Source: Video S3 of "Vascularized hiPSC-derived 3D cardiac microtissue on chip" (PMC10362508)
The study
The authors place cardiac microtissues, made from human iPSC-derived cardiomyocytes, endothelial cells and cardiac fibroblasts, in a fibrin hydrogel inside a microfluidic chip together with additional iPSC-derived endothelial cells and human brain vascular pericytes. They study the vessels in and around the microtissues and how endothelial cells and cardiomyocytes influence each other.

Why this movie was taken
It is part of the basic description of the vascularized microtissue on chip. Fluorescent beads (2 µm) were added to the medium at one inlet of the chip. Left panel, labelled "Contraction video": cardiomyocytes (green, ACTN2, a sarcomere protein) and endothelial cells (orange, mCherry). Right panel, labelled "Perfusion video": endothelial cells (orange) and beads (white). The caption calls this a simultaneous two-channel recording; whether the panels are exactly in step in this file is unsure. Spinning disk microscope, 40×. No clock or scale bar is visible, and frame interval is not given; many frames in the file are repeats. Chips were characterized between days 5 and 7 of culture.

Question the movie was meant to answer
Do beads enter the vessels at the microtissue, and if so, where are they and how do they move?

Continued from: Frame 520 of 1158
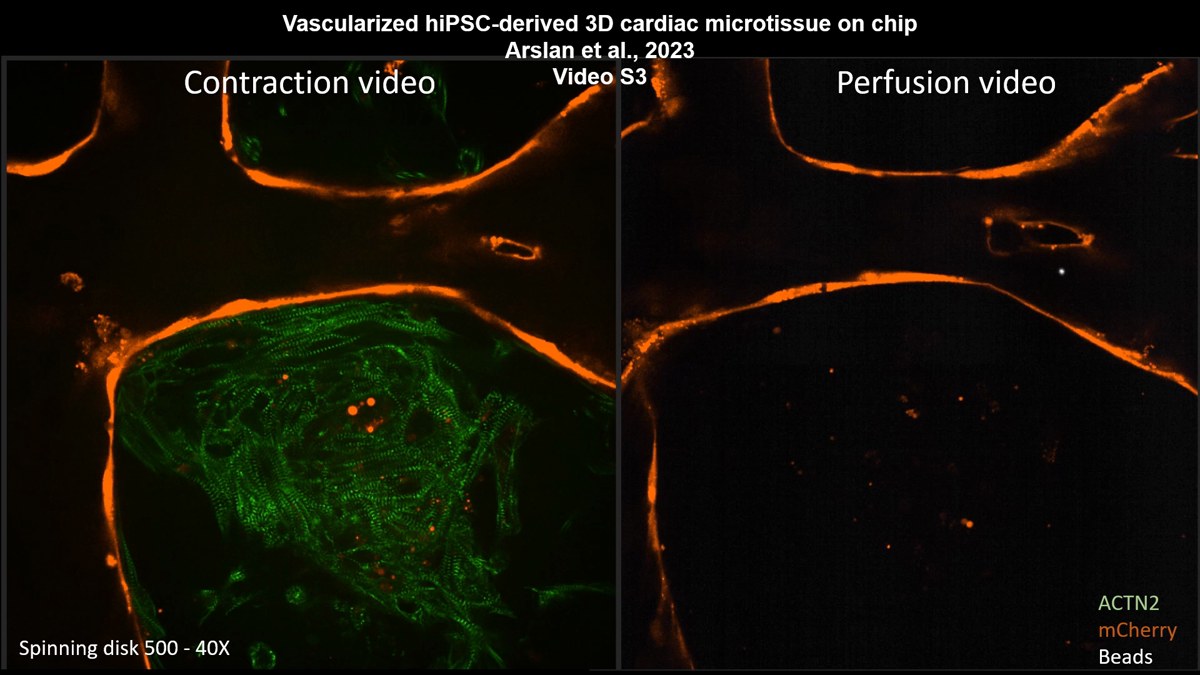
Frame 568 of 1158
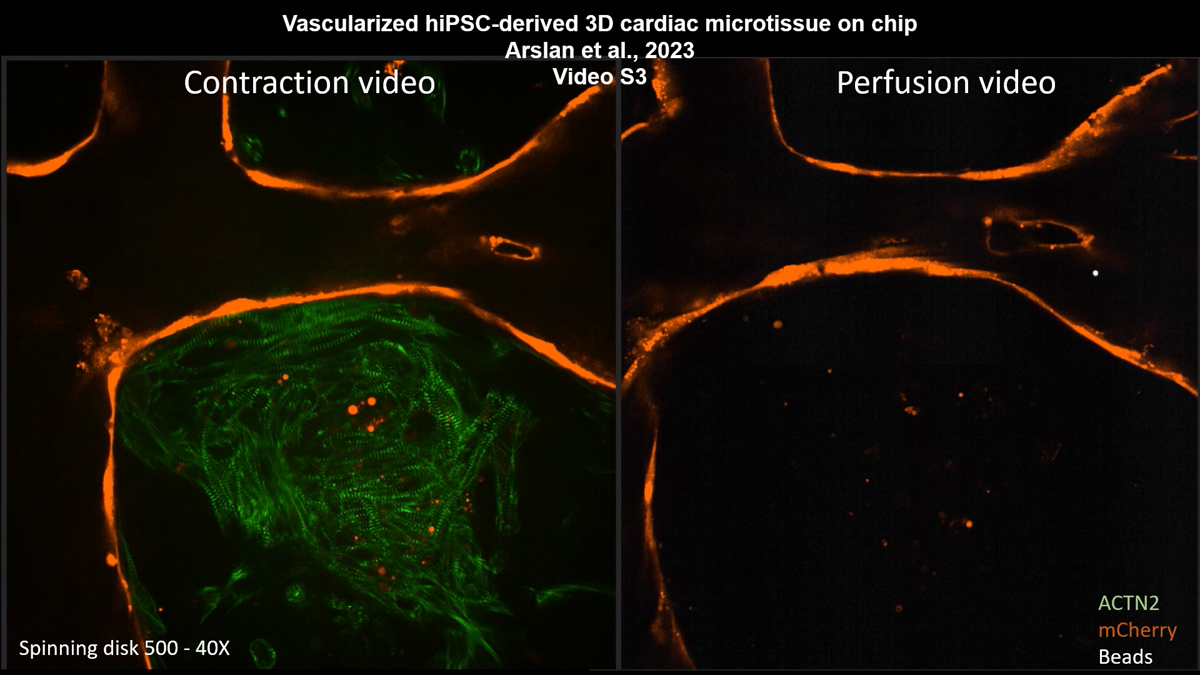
The cardiomyocytes beat in both panels, and in the perfusion panel the beat reverses the fluid beside the tissue. The bead first drifts about two bead-widths inward; the wall and the mCherry spot beneath it shift toward the lumen by 552, and at the peak the lumen is about a quarter narrower in this plane. Only later, between 560 and 568, does the bead jump eight to nine bead-widths outward, to the outer end of the endothelial ring. A wall bulging into the lumen would displace incompressible fluid this way. The bead lags the wall by one recorded image, as near frame 311, so the delay is probably sequential channel recording. This setback is larger than the last, perhaps because the bead sat closer to the bulge and in the narrow gap between ring and wall. Flow past the microtissue is thus probably a slow inward drift with beat-driven reversals.

In the contraction panel, the endothelial sheet returns by 528 and is gone by 568. The onset falls about 140 frames after 384, again matching the sequence after frame 1 and favouring a restarted clip. ACTN2 again trails the wall, holding its resting pattern at 528 and staying smeared beneath the recovered wall at 568.

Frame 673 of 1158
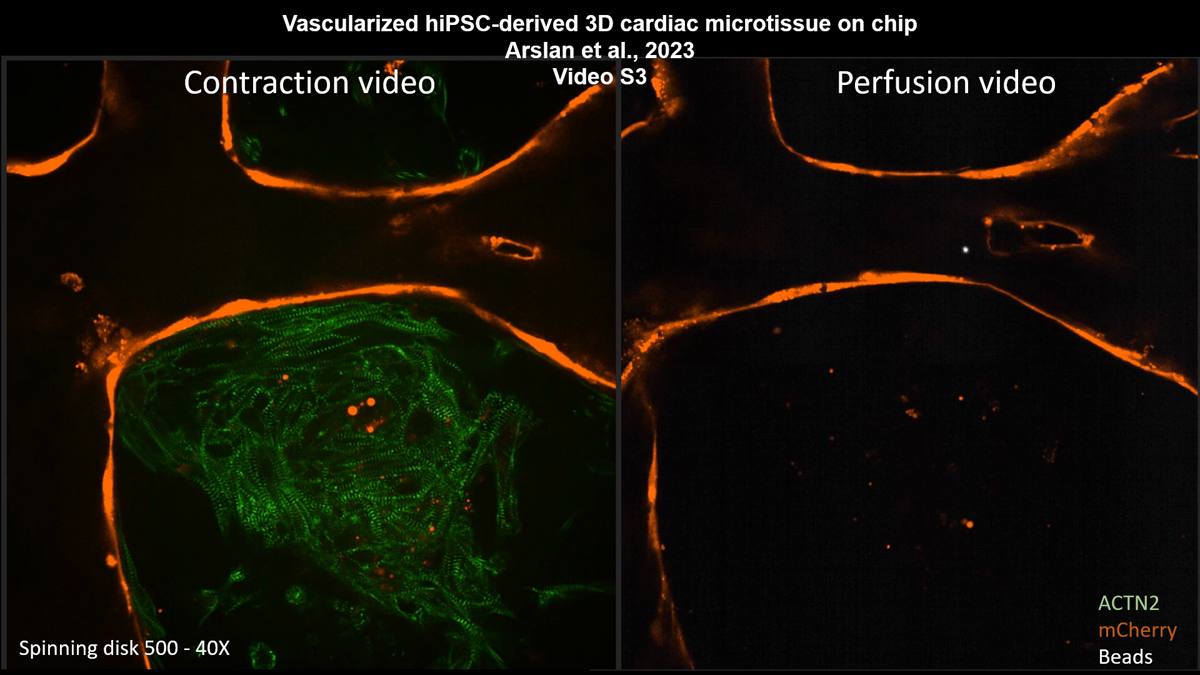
Fluid carries the bead past the endothelial ring and on along the microtissue. In the perfusion panel, the wall is still displaced at frame 585, loses its lumen-side fringe by 603 and has settled by 621, and the nearest mCherry spot recoils with it. The bead barely moves at first, then travels about twenty bead-widths inward in all. It is fastest, about six bead-widths per recorded image, just as the wall finishes its recoil, then slows to about three and keeps going beside resting walls. Refilling of the lumen thus probably drives the early surge and inlet flow the continued advance. The bead has more than regained the ground lost in the beat.

As the bead clears the ring's inner end, it moves toward the middle of the lumen, as it would if streamlines rejoined behind an obstacle. This fits the ring being an obstacle that fluid passes around, although the bead shows only one side. The bead remains outside the microtissue.

In the contraction panel, the cardiomyocytes rest, their striations sharp again.

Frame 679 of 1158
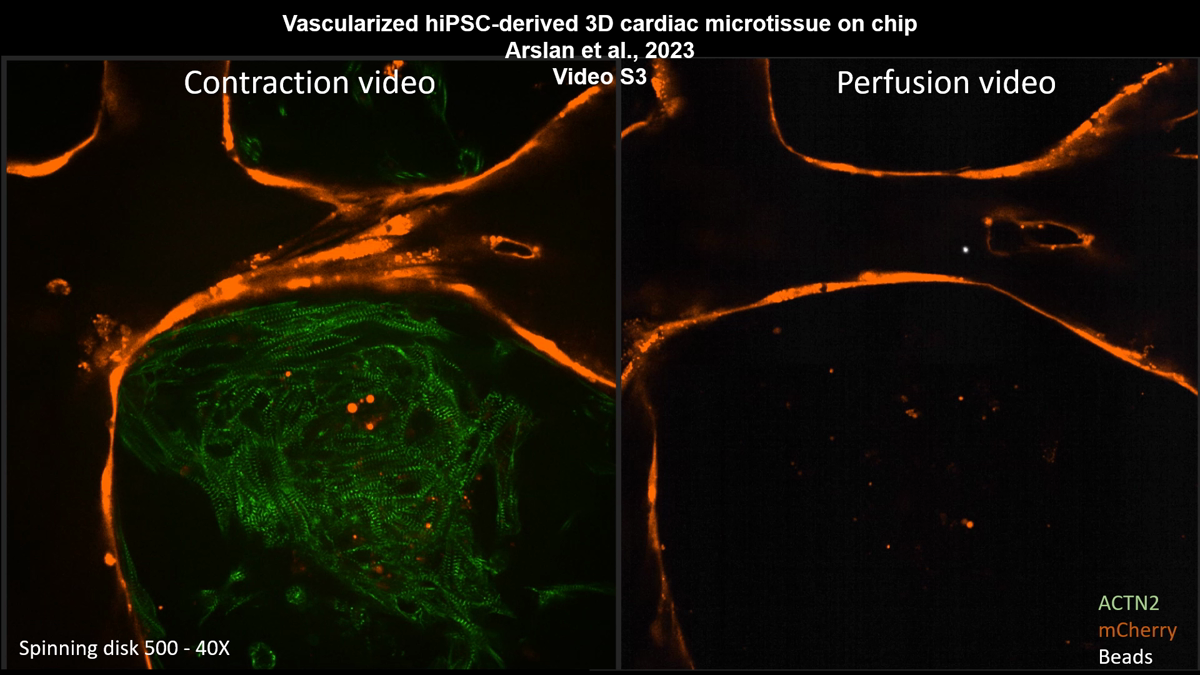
The cardiomyocytes contract again, carrying the vessel's floor or roof back through the optical section. By frame 679 the sheet of elongated, mCherry-positive endothelial cells bridges the lumen in its familiar shape and joins the opposite wall, while the endothelial ring stays sharp and almost in place.

This onset comes about 150 frames after the one near 528. Onsets near 384, 528 and 679 thus repeat the spacing of the first three, near 4, 149 and 299. A restarted clip is now much likelier than an early beat, so these are probably the same beats shown again, not new evidence of rhythm.

mCherry spots inside the tissue shift slightly toward the vessel, yet the ACTN2 striations around them keep their sharp resting pattern. Neighbouring structures in one tissue should move together, so this strengthens sequential channel recording as the cause of the lag.

The perfusion panel is still showing the same recorded image, so this short interval says nothing about flow.

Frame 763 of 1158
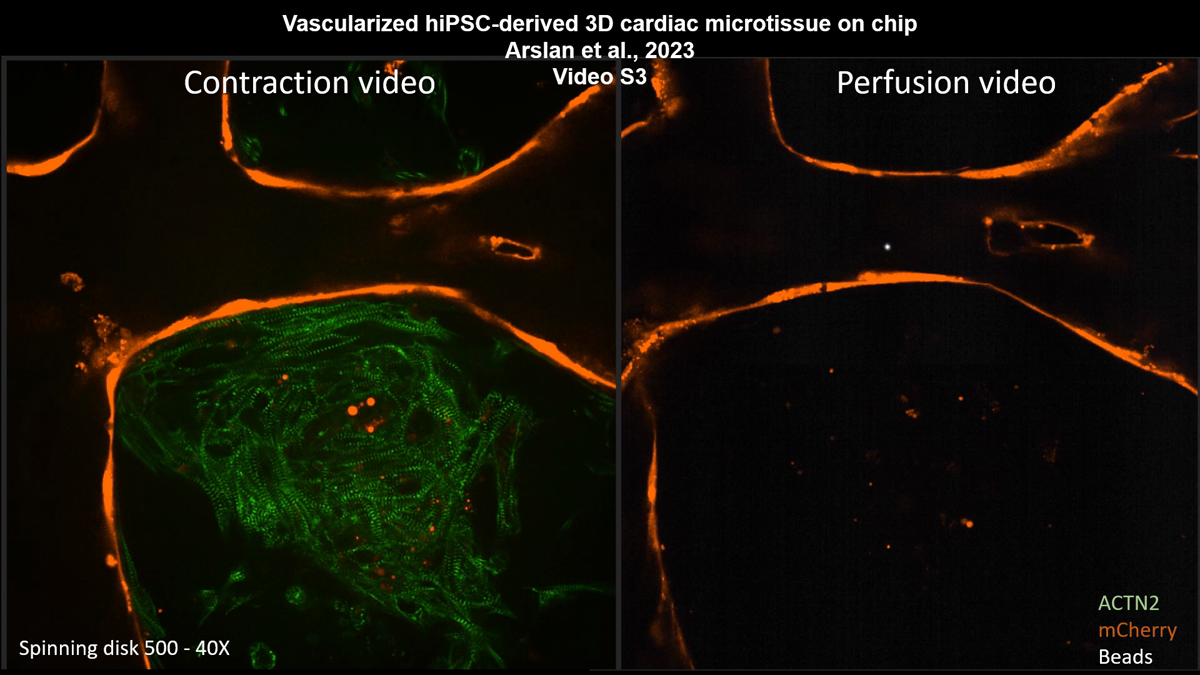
Fluid now carries the bead steadily along the open vessel. In the perfusion panel, it moves about thirteen bead-widths away from the endothelial ring in nearly equal steps, on an almost straight path, while both walls stay still. Neither fading elastic refilling nor random diffusion would give such even, one-way travel, so this is the clearest evidence so far for pressure-driven flow from the inlet. The bead remains in the lumen, closer to the microtissue-side wall than the opposite one, and does not cross the endothelium into the tissue.

In the contraction panel, the cardiomyocytes complete their beat. Shifted, striated myofibrils appear under and among the endothelial sheet by frame 693 and remain at 707. By 721 the sheet has gone and the wall is single, but many myofibrils are still smeared; their striations are sharp by 735 and the tissue then rests. ACTN2 thus trails mCherry again, further favouring sequential channel recording over a real mechanical delay.

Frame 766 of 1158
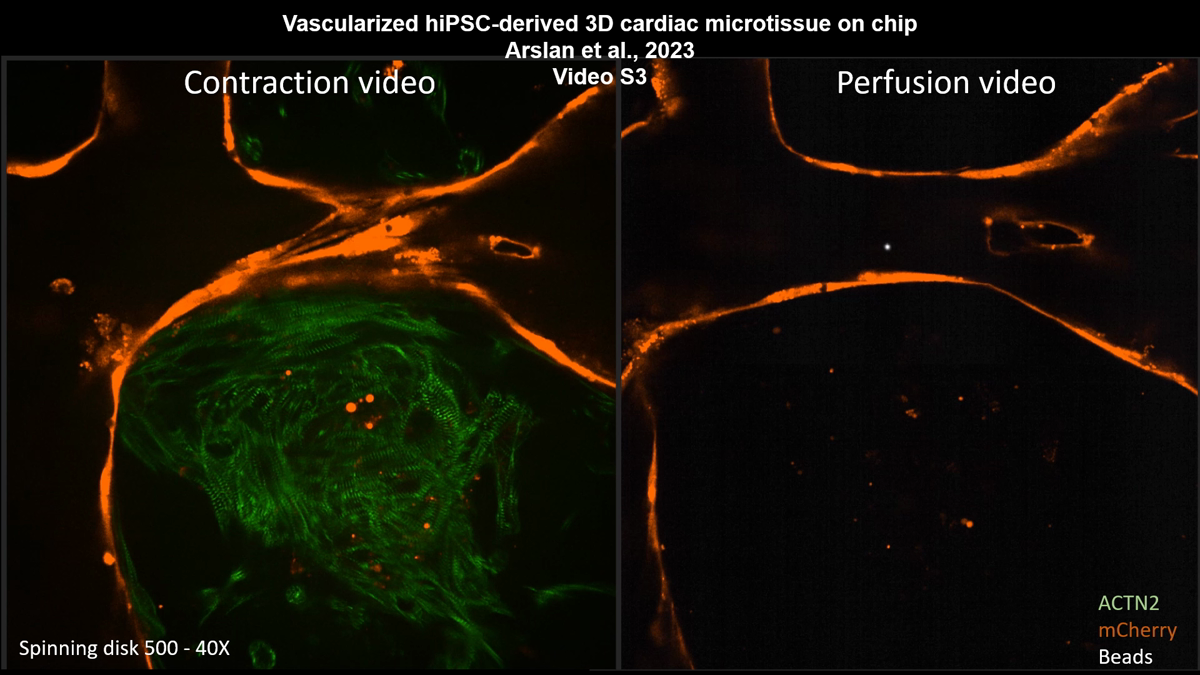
The cardiomyocytes appear in a contracted state again, with the vessel's floor or roof carried through the optical section, but this is a beat already shown. The contraction panel is at rest at frame 763; by 764 the same face-on endothelial sheet bridges the lumen, and mCherry spots within the tissue shift slightly toward the vessel. This onset falls about 85 frames after 679 and 380 after the one at 384, breaking the usual spacing exactly as before, so the clip very likely loops.

ACTN2 striations smear under the wall in the same step, while some deeper ones stay sharp, so the displacement is again greatest near the vessel. The loop join itself falls a few frames earlier, while the tissue rests, so the smear belongs to the beat and not to a cut. The ACTN2 pattern is still mostly in its resting place beneath a fully displaced sheet. ACTN2 thus trails mCherry here too, as expected if the beat began during the ACTN2 exposure and mCherry was recorded afterwards.

The perfusion panel repeats one recorded image here, so flow is not tested.

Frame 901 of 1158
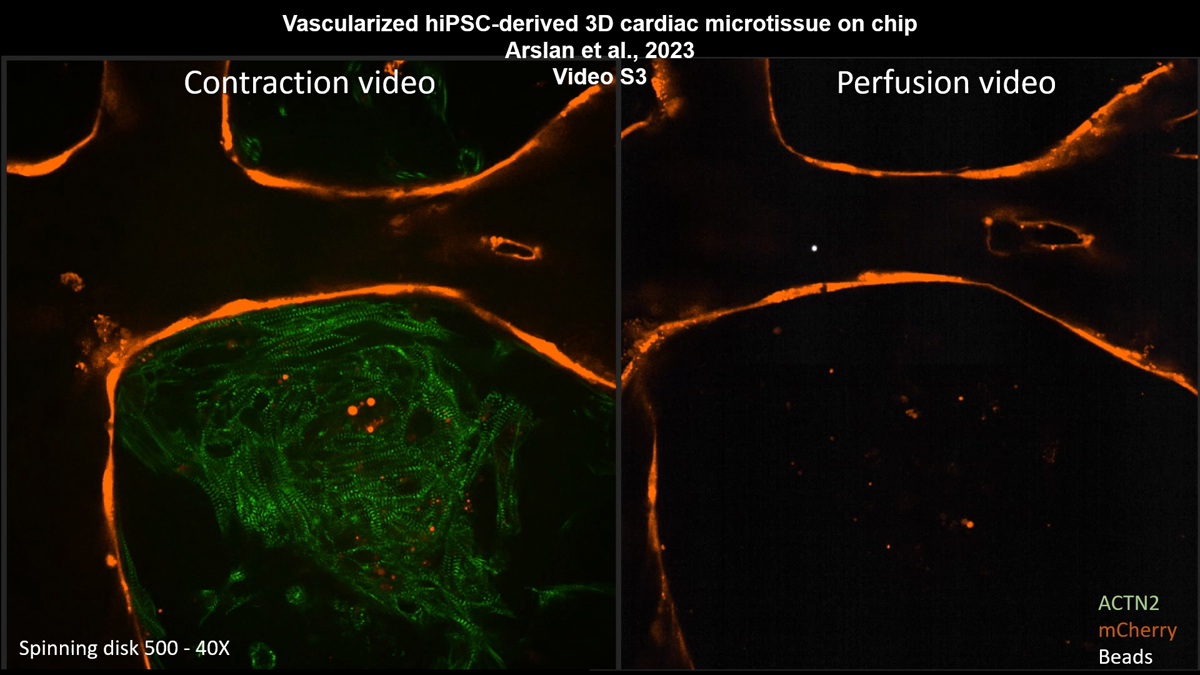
The cardiomyocytes in the perfusion panel beat again, and this time the beat moves the bead sideways rather than back. The microtissue-side wall and the mCherry spot beneath it shift toward the lumen by frame 789. By 811 the bead lies four to five bead-widths closer to the opposite wall, several bead-widths further inward, and much dimmer. As the wall recoils, between 811 and 856, the bead returns near its former path and brightens, then drifts on inward, twelve to thirteen bead-widths overall. The dimming suggests that fluid also moved in depth.

A bulging wall probably pushes fluid away from itself, so the bead's displacement depends on where it sits relative to the bulge. Here it lay over the bulge, and it moved mostly across the vessel; earlier it lay to one side and was pushed along it.

Beats in this panel recur about every 215 to 240 frames while the bead keeps advancing, so these are separate beats at a fairly regular rhythm.

The contraction panel relaxes and rests exactly as after 384, supporting the loop.

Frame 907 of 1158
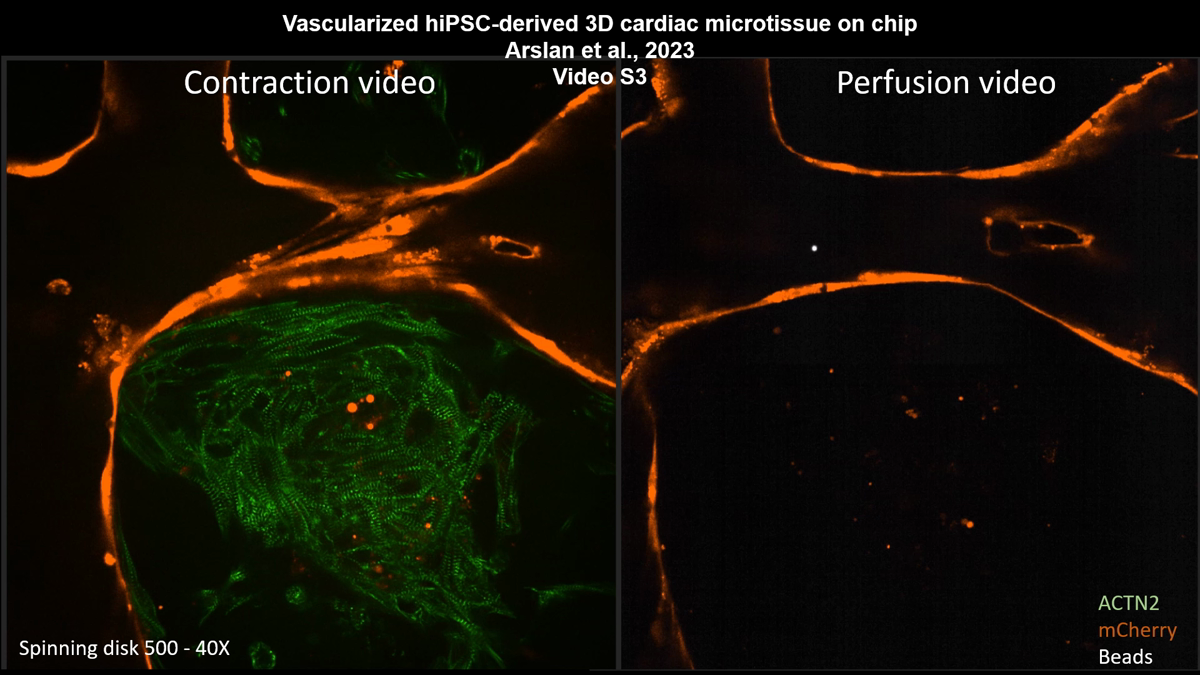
The cardiomyocytes pull the vessel's floor or roof into the optical section again, right where the loop predicts. The contraction panel is at rest at frame 903, and by 907 elongated mCherry-positive endothelial cells bridge the lumen and merge with the opposite wall at a point. This onset comes about 140 frames after 764, matching 528 after 384, so it is probably the same beat replayed. mCherry spots in the tissue shift slightly toward the vessel while the ACTN2 striations stay sharp in their resting pattern, again fitting sequential channel recording.

A small mCherry-positive fragment farther along the lumen shifts about its own width away from the deforming region. Displaced fluid may push it, or it may be attached to endothelium moving out of view.

The perfusion panel shows one repeated image here, so this interval says nothing about flow.

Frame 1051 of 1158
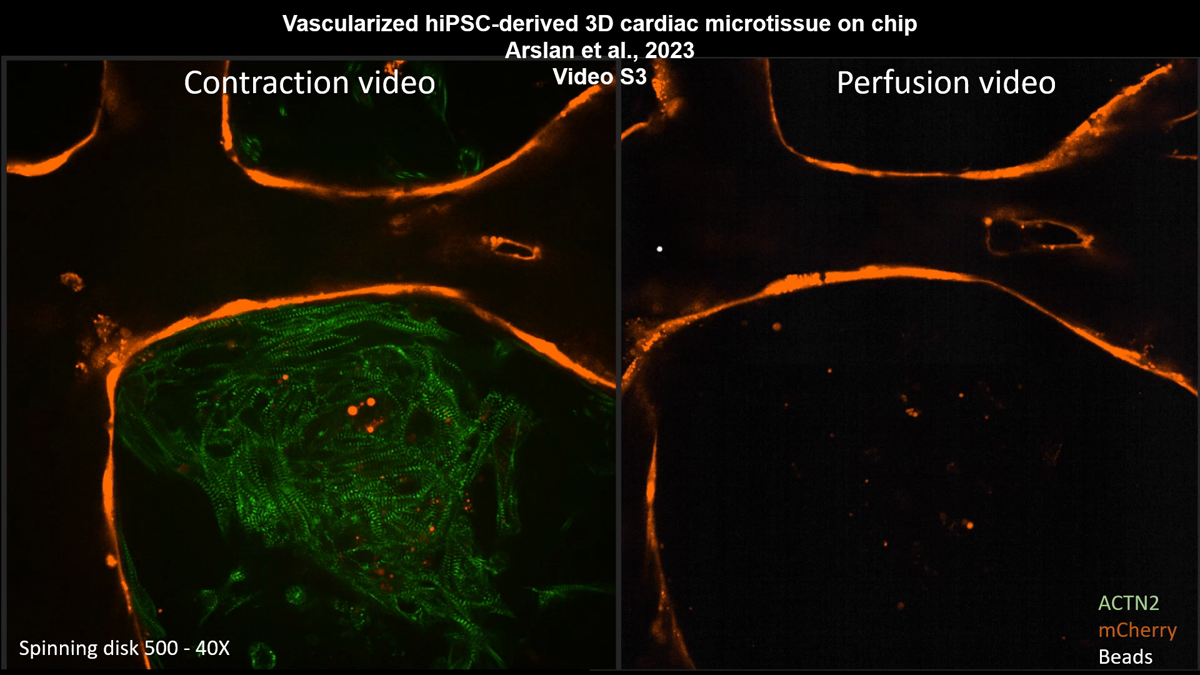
The beating cardiomyocytes now push lumen fluid in the same direction as the slow flow. In the perfusion panel, the bead first drifts nine to ten bead-widths away from the endothelial ring while the walls rest. Between frames 1003 and 1027 the microtissue-side wall broadens and shifts into the lumen, and the bead jumps about thirteen bead-widths onward and toward the opposite wall. Earlier beats pushed it back when it lay on the ring side of the bulge; it now lies beyond, which supports fluid being displaced to both sides. By 1051 the wall has partly recoiled; the bead has advanced about six bead-widths further while moving back toward the microtissue-side wall, so no backflow along the vessel shows yet. It remains in the lumen, outside the microtissue.

In the contraction panel, the replayed beat ends: the sheet is gone by 955 and the striations are sharp by 979. The shifted mCherry fragment has returned, so it is more likely tethered to endothelium than carried freely by fluid.

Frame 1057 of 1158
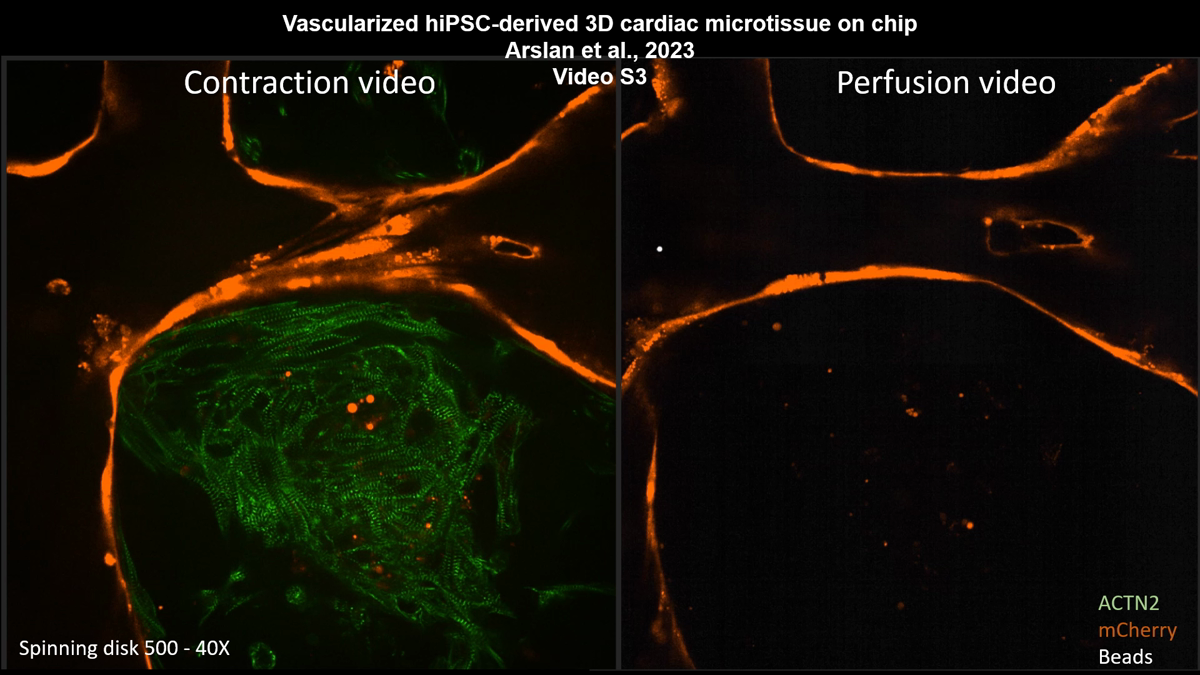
The contracting cardiomyocytes carry the vessel's floor or roof through the optical section again, probably in the same beat replayed. By frame 1056 the mCherry-positive endothelial sheet spans the lumen, about 150 frames after the onset near 907, matching 679 after 528. The small fragment farther along the lumen shifts away from the deforming region again, as a tethered structure in a replayed beat would. mCherry spots within the tissue shift slightly toward the vessel while ACTN2 keeps its sharp resting pattern, the familiar channel lag.

The sheet meets the opposite wall in a V, so in this plane the endothelium separates the dark lumen into two pockets. This probably does not mean the vessel closes: the lumen may stay open above or below. In the perfusion panel, where the ring and walls differ in outline and the depth may differ, the lumen narrowed but stayed open through every beat.

That panel shows one repeated image here, so flow is not tested.

